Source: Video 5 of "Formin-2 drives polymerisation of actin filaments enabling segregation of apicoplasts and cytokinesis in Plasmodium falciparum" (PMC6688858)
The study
The authors express a fluorescent actin-binding nanobody ("chromobody") in the malaria parasite Plasmodium falciparum, grown in human red blood cells, to look at filamentous actin (F-actin) in living parasites. They also study actin and actin regulators in this parasite and in Toxoplasma gondii.

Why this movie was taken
It is part of the basic description of the sensor across life-cycle stages, here the gametocyte (sexual stage). No drug treatment is mentioned; the exact parental line is not stated for this movie. Two example gametocytes are shown, one per row. Left column: CB-EME, the actin chromobody fused to the emerald tag (green), which reports F-actin and does not distinguish between the parasite's two actins, both expressed in gametocytes. Right column: brightfield of the same field. The printed clock runs from 0 to 60 s; the methods give 1 s intervals for live imaging other than egress, but the interval is not stated for this movie. Scale bar 5 µm.

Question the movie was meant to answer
Where is the F-actin signal in live gametocytes, and does its distribution change over time?

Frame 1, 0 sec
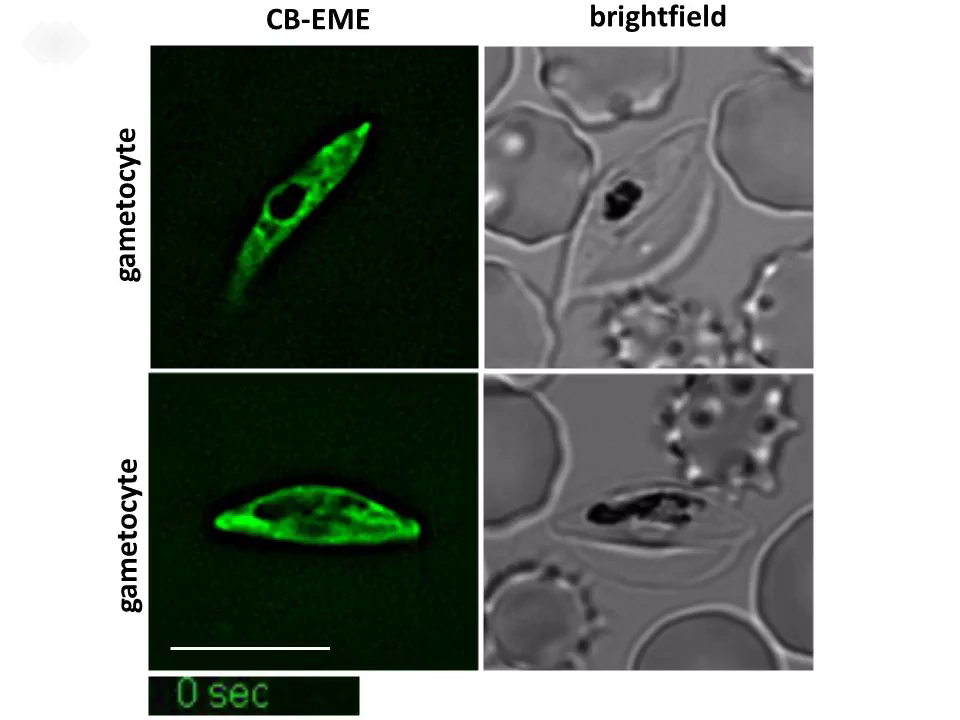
The system is the *Plasmodium falciparum* gametocyte, the sexual precursor that grows inside a red blood cell until a mosquito takes it up. Known work shows that its elongated form is built by a membrane-and-microtubule pellicle, and fixed-cell studies place actin beneath this pellicle and at the cell ends. Malaria actin filaments are typically short and unstable, so this movie uses the actin chromobody to ask where F-actin lies in living cells and whether it rearranges within a minute. Unbound chromobody also fills the cytoplasm, so diffuse signal alone does not prove filaments.

Both parasites are elongated with tapered ends, probably around stage III–IV, and each still sits in its host cell, whose membrane bows out beside it in brightfield. In the plumper, D-shaped parasite, chromobody is concentrated at both ends, especially one, and along the periphery, with strands crossing the interior. The slender one has a bright tip and a mesh through its body, while its other end fades, perhaps out of focus. The main signal-poor spaces match the dark hemozoin in brightfield, so chromobody is probably excluded from the food-vacuole compartment there, and the bright rim around it could be actin or squeezed cytoplasm. One frame cannot show dynamics.

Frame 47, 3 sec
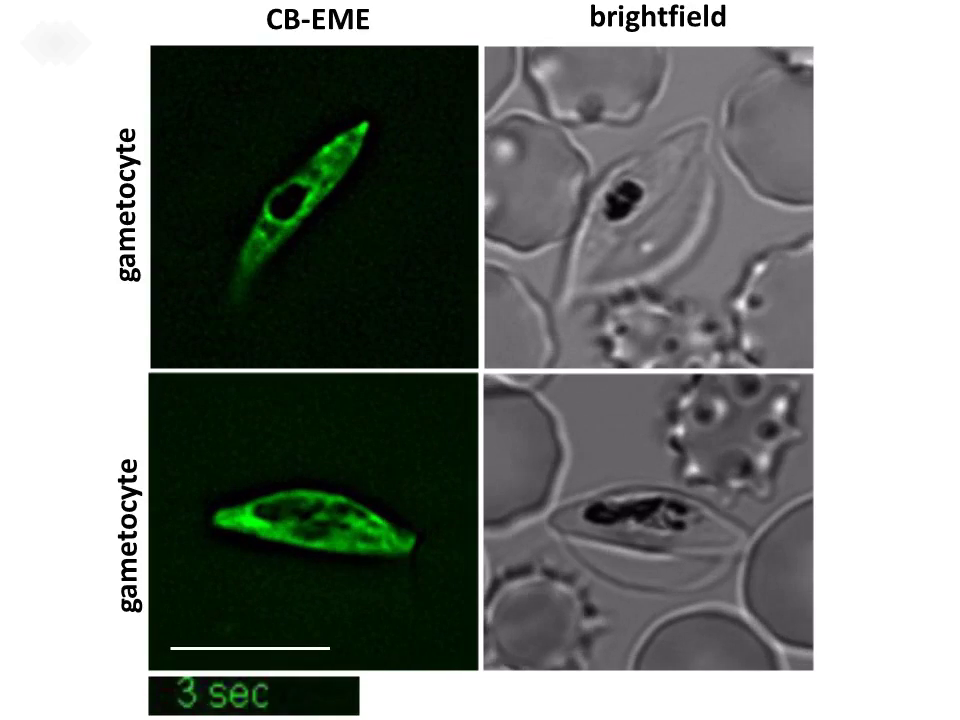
The plumper gametocyte pivots slightly together with its host cell, one tip swinging a few degrees within about a second and further by 3 s, while it keeps its length and outline. Passive drift in the medium probably explains this: gametocytes are not known to glide, and the pellicle's microtubules would hold the body stiff.

Inside it, chromobody signal changes too: the brightest end dims and looks less compact, the opposite cap fades, and the central strands read as a more open mesh. Rapid filament turnover could do this, but the host membrane and hemozoin also sharpen in brightfield, so the cell has probably rolled or shifted in depth, and a different slice of the same network is being sampled. The dimming therefore does not yet show actin disassembly.

The slender gametocyte is a useful comparison. It barely moves, and its bright tip and the rim around the hemozoin compartment persist, with only small flickers in the mesh. Its F-actin-associated pattern is thus largely stable over seconds.

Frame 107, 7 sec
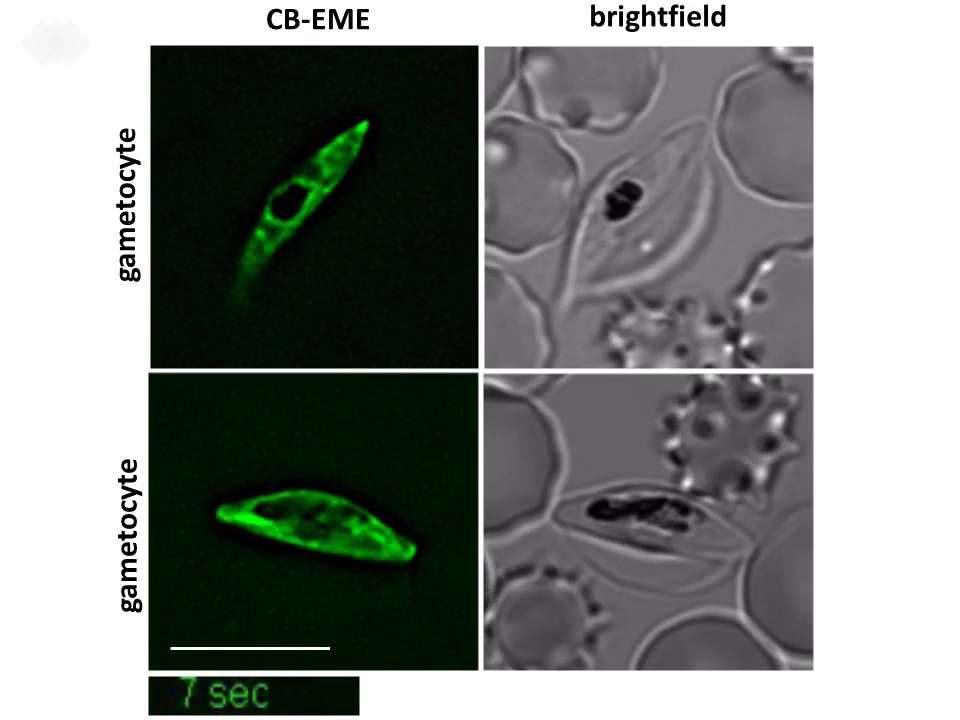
The plumper gametocyte keeps turning slowly the same way, about four degrees in 4 s, and the cap that had faded at one chromobody-rich pole comes back: it returns by 4–5 s, fades at 6 s and is a compact, rounded cap again at 7 s, with a sharper line of signal along the periphery. The other pole keeps its bright wedge but a dimmer extreme tip. A cap that disappears and returns within a second or two fits a changed optical slice better than loss of actin. Disassembly and regrowth within seconds remains possible, but the hemozoin changes outline over the same interval, its crystals spreading into a longer, looser group, as expected if the cell rolls. Independent crystal movement within the vacuoles could add to this. The interior strands also shift, so they cannot yet be read as filament turnover.

The neighbouring crenated red cell rolls closer until its spikes nearly touch or overlap the host cell's edge. Uninfected cells are therefore moving too, which favours passive drift over parasite motility.

The slender gametocyte keeps its bright tip and the rim around its hemozoin; only the fine mesh toward its fading end flickers.

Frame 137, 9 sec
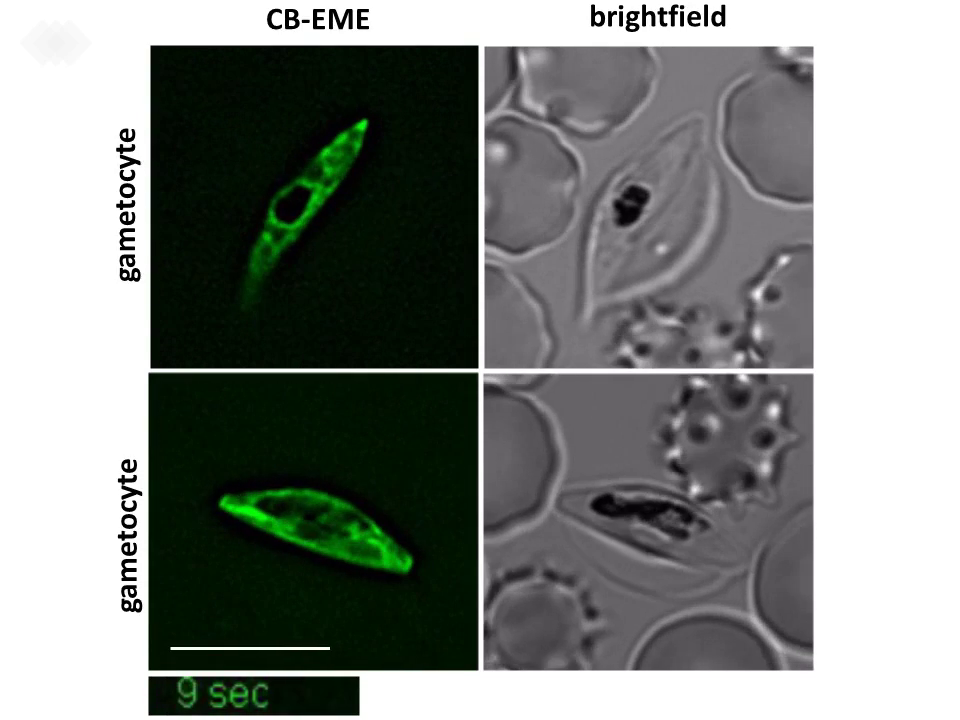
Both gametocytes now turn as stiff bodies and carry their actin pattern with them. The slender one, nearly still until now, swings its fading end about four degrees around its bright tip between 7 and 8 s in fluorescence; its host cell and hemozoin show the same swing in brightfield only at 9 s, so the brightfield image is probably taken slightly later than the fluorescence one. The chromobody rim around the hemozoin stays closed and travels with it, so this compartment seems held in place rather than floating freely.

The plumper gametocyte makes its largest single step so far, about seven degrees between 7 and 8 s in the same direction, then pauses. Its hemozoin largely keeps its arrangement this time, which weakens the idea of free crystal movement. Chromobody still marks both poles and the periphery, but one rounded cap narrows, and the other end resolves into a brighter edge around a dimmer pocket. That could be local filament remodelling, but a slight roll or focus change is more likely because the overall layout persists. Nearby red cells shift a little too, so drift in the medium remains the probable cause of the turning.

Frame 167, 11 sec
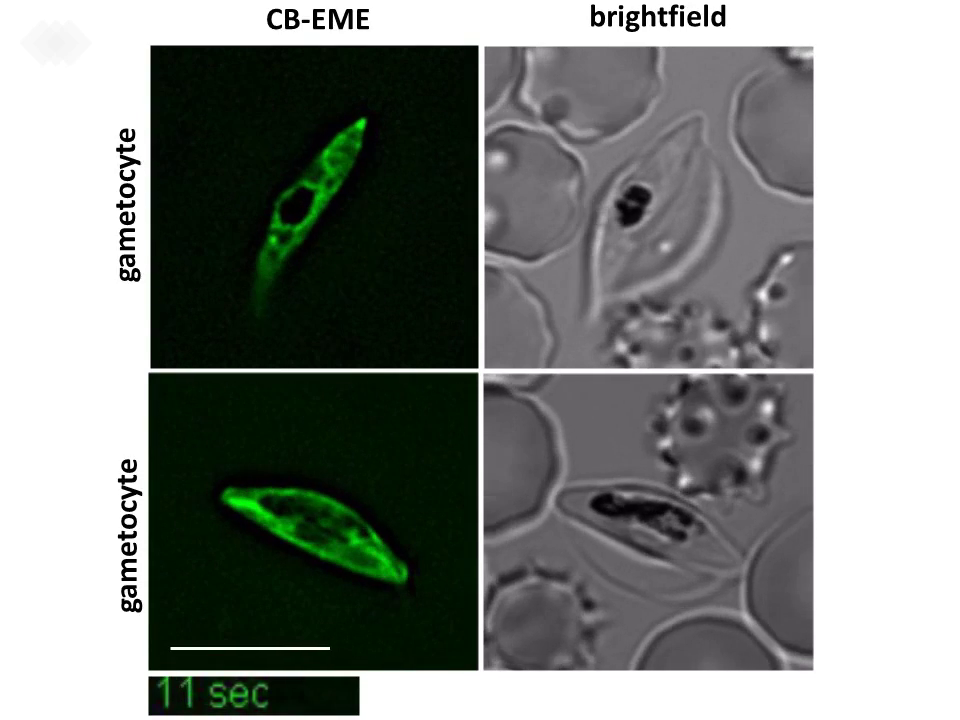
The plumper gametocyte turns about another five degrees in the same direction, and its actin pattern turns with it. Chromobody still forms a strong wedge running from one pole along the flatter edge, a thinner line under the curved edge, and strands between the signal-poor pockets. Keeping this layout while the cell rotates fits actin anchored to or near the stiff pellicle better than a freely flowing pool, though unbound chromobody confined by the same organelles would also be carried along. The opposite pole loses some brightness and its cap becomes more pointed, most likely because the tip is tilting relative to the focal plane.

The slender gametocyte swings its fading end a little further, mostly before 10 s, then nearly stops. Its bright tip holds. The rim around its hemozoin becomes more angular and a small bright spot sharpens beside it, but brightfield focus shifts too, so local actin assembly is only a possibility.

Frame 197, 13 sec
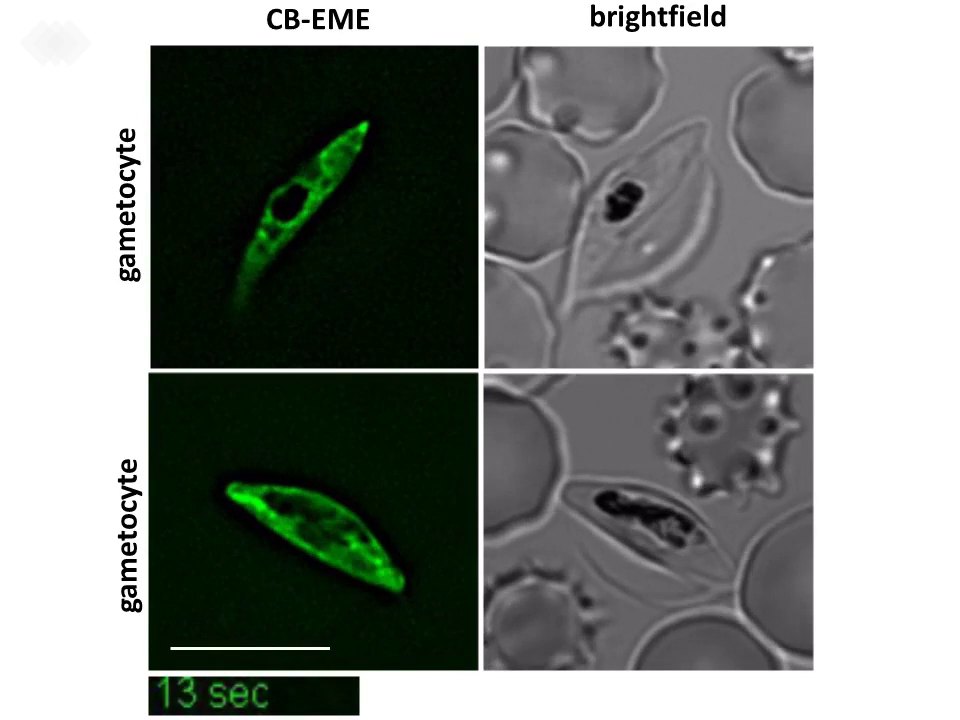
The slender gametocyte now swings back. Its fading end, which had turned about nine degrees between 7 and 10 s, returns by about six degrees, mostly between 11 and 12 s, to nearly where it was at 7 s. Its host cell and hemozoin swing back with it and its length holds, so this is rocking of a stiff body, and it points to an outside push or drift rather than active bending. Chromobody still marks the tip and the closed rim around the hemozoin, while the small bright spot beside it becomes less distinct, giving no support for lasting local actin assembly.

The plumper gametocyte turns about five degrees more in its usual direction, and the actin pattern turns with it; the crenated cell near it shifts too. Its far pole regains a compact, rounded chromobody cap, while the wedge at the other pole looks narrower and more broken. A cap that fades and returns within seconds fits a tip tilting in and out of focus, although rapid filament turnover is not excluded. The polar and peripheral enrichment itself persists.

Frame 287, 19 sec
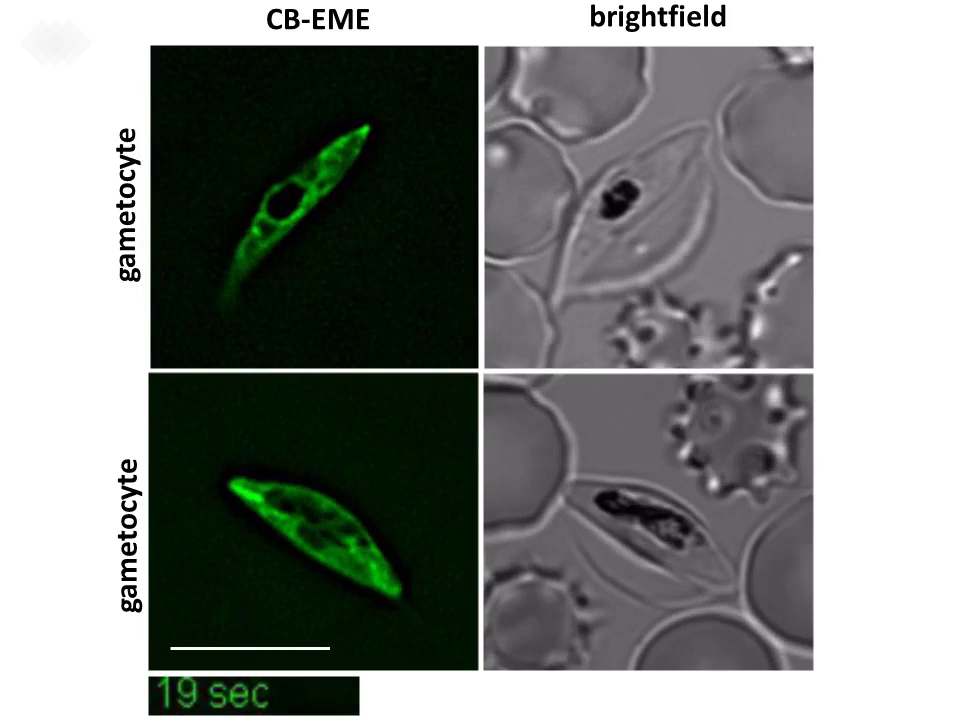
Both gametocytes end up only about four degrees from where they were 6 s ago, but the plumper one gets there by rocking: in fluorescence it recoils about five degrees by 14 s, its first clear reversal, turns about nine degrees forward again by 16 s and then nearly stops. A stiff body that jerks back and forth fits jostling better than directed motility. The slender one drifts a little further back in small steps. The F-actin-associated layout holds in both, and red cells around the slender parasite shift too, still favouring passive movement.

In the plumper gametocyte, the chromobody wedge that looked broken at 13 s becomes a short, bright bar behind one pole by 17–19 s, while the opposite cap tapers and loses its knob. The interior strands now separate the signal-poor pockets more clearly. Because the hemozoin barely rearranges, a large roll is unlikely; a small tilt could explain these changes, but local filament bundling or turnover at the pole is also possible.

In the slender gametocyte, the rim around the hemozoin rounds out from its angular shape and stays closed. This fits a flexible compartment boundary or a slightly different slice through it. Its tip stays bright, so the polar enrichment outlasts these finer changes.

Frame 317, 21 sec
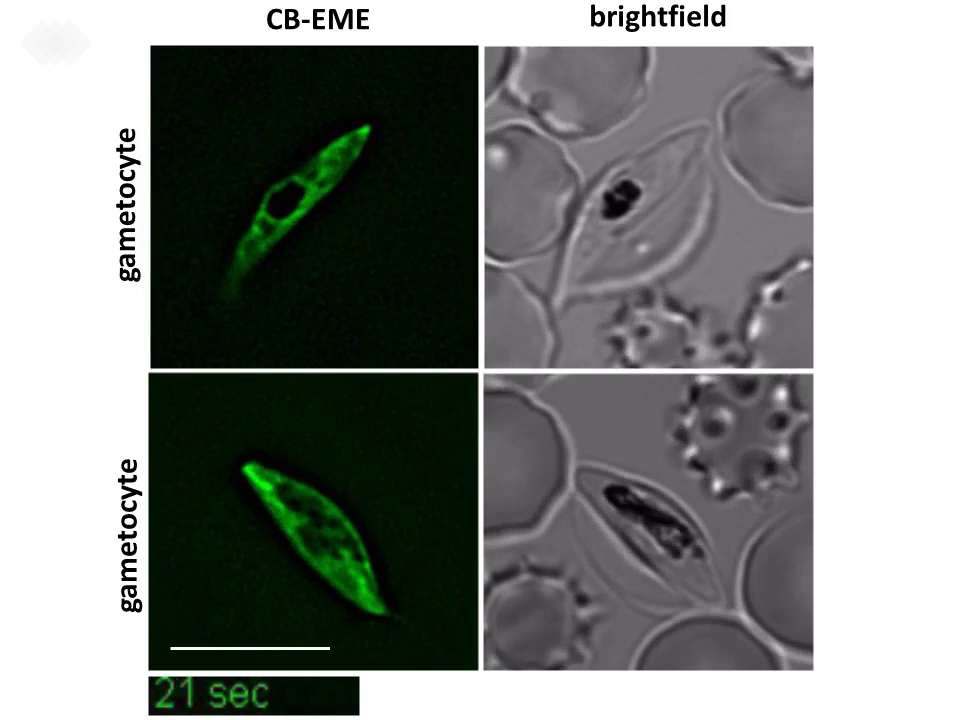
The plumper gametocyte speeds up again, turning about 13 degrees in 2 s in the same direction, split fairly evenly between the two seconds. Its end-to-end length barely changes and its host cell turns with it, so the parasite still behaves as a stiff body. One end of the infected cell slides along a neighbouring red cell that hardly moves, while the crenated cell's spikes shift. Passive turning, perhaps guided by contact with neighbours, remains the best explanation.

Its chromobody pattern rotates with it. The short bar behind one pole becomes a longer, more broken streak along the flatter edge, and the opposite cap narrows to a point. Because the hemozoin also looks regrouped, a small roll probably contributes; filament remodelling remains possible.

The slender gametocyte is almost still. Its bright tip and closed rim around the hemozoin persist, although the rim becomes angular again, so the rounding at 19 s was a fluctuation in shape or optical slice, not a lasting change.

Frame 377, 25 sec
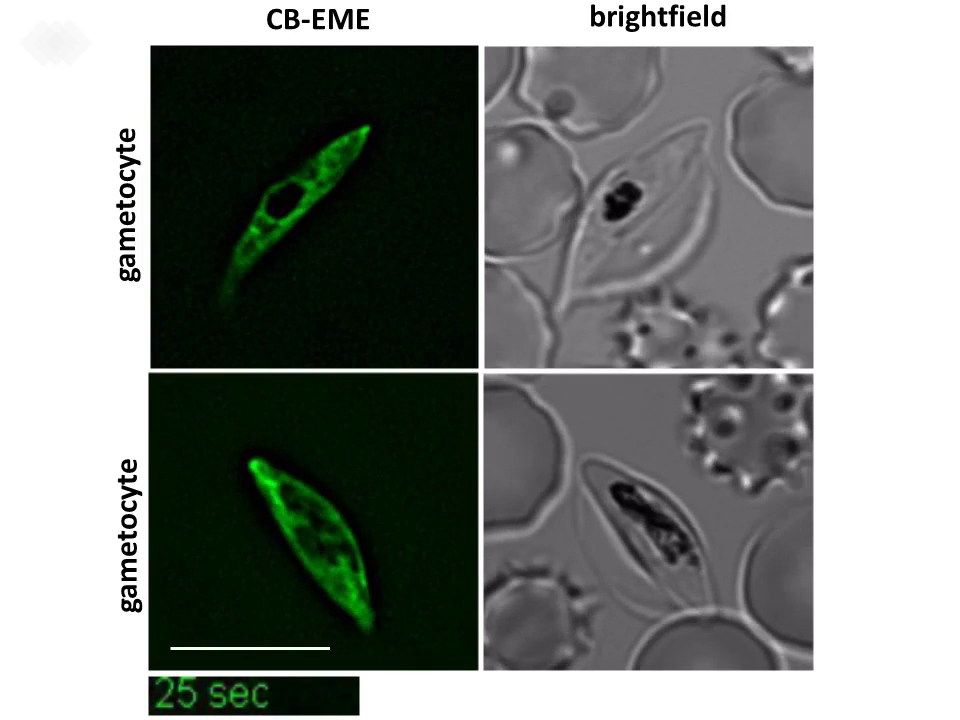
The plumper gametocyte keeps turning the same way, by about six degrees, mostly between 22 and 24 s, then stops by 25 s, and its length hardly changes. One end of its host cell comes away from the neighbouring red cell while the other stays close to the cell beyond it. Turning therefore doesn't depend on the lost contact, and these jerky steps still fit passive drift of a stiff parasite.

Its chromobody pattern shifts as it turns. The streak along the flatter edge fades, the pole beside it regains a rounded cap, and the line beneath the curved edge becomes sharper and more continuous. The signal-poor pockets also open more clearly while the hemozoin keeps its general arrangement. A slight tilt probably brings a different slice into focus, though local filament turnover could contribute.

The slender gametocyte flicks its fading end about five degrees at 22 s and is back by 23 s, then lies still as neighbouring cells shift. Its bright tip and closed, angular rim persist, while the mesh toward its fading end becomes more distinct, perhaps through a small focus change. Polar enrichment thus remains the stable feature.

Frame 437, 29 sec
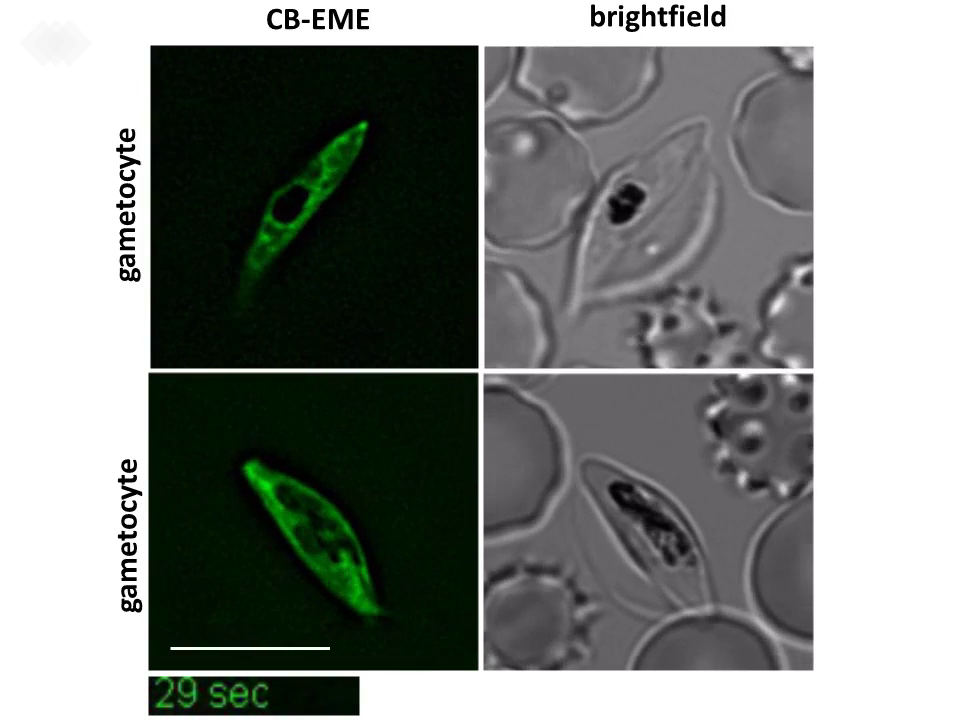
Both gametocytes are still moved as stiff bodies, and their F-actin-associated layout survives the movement. The slender parasite, quiet at first, swings its fading end about five degrees, mostly between 28 and 29 s. Its host cell's narrow end separates from the adjoining red cell while the crenated cell shifts beside it, so jostling or release of contact probably causes the swing. Its bright tip persists, and the rim around the hemozoin lengthens but stays closed.

The plumper gametocyte has stopped turning in its earlier direction and creeps back by about four degrees. Chromobody remains along the curved edge and at both poles, but one pole becomes broader and its tip blurs, while a hooked strand stands out nearby between signal-poor pockets. The opposite pole also dims for a few seconds from 26 s and recovers in part by 29 s. Tilt of the tips probably contributes; local filament rearrangement is possible. Because brightfield can follow a turn up to a second late, hemozoin arrangement should be used only loosely to judge roll at a given second.

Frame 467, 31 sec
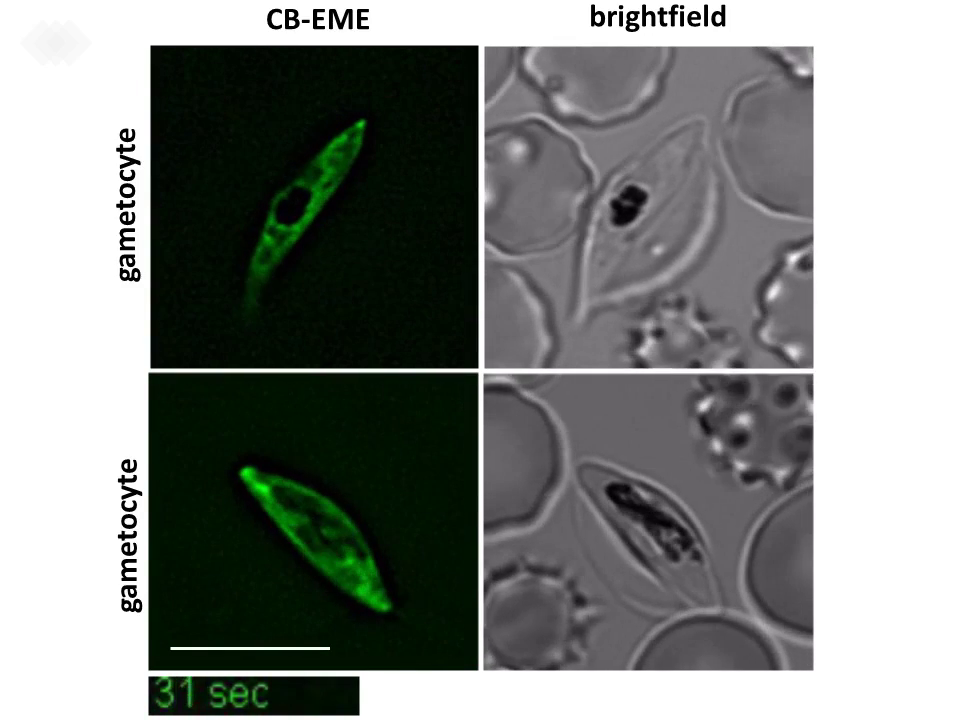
The plumper gametocyte keeps turning back against its original direction, by about five degrees and mostly between 30 and 31 s, as a stiff body of nearly constant length. This time its hemozoin and host cell visibly turn with it in brightfield too. Chromobody returns to compact caps at both poles, including the tip that was broad and blurred at 29 s. Meanwhile the hooked strand loses its shape and the signal-poor pockets become smaller and hazier. Sharper tips alongside a blurrier interior suggest that the long axis has levelled and a different slice is in view, so the hooked strand gives no evidence of lasting bundling. Rapid turnover of fine filaments could still contribute.

The slender gametocyte swings its fading end only a few degrees more. The rim around its hemozoin narrows and becomes jagged but stays closed, and its tip remains marked. The nearby crenated cell shifts and blurs, so cells are also moving in depth. Fine strands remain changeable, whereas polar and peripheral enrichment persists.

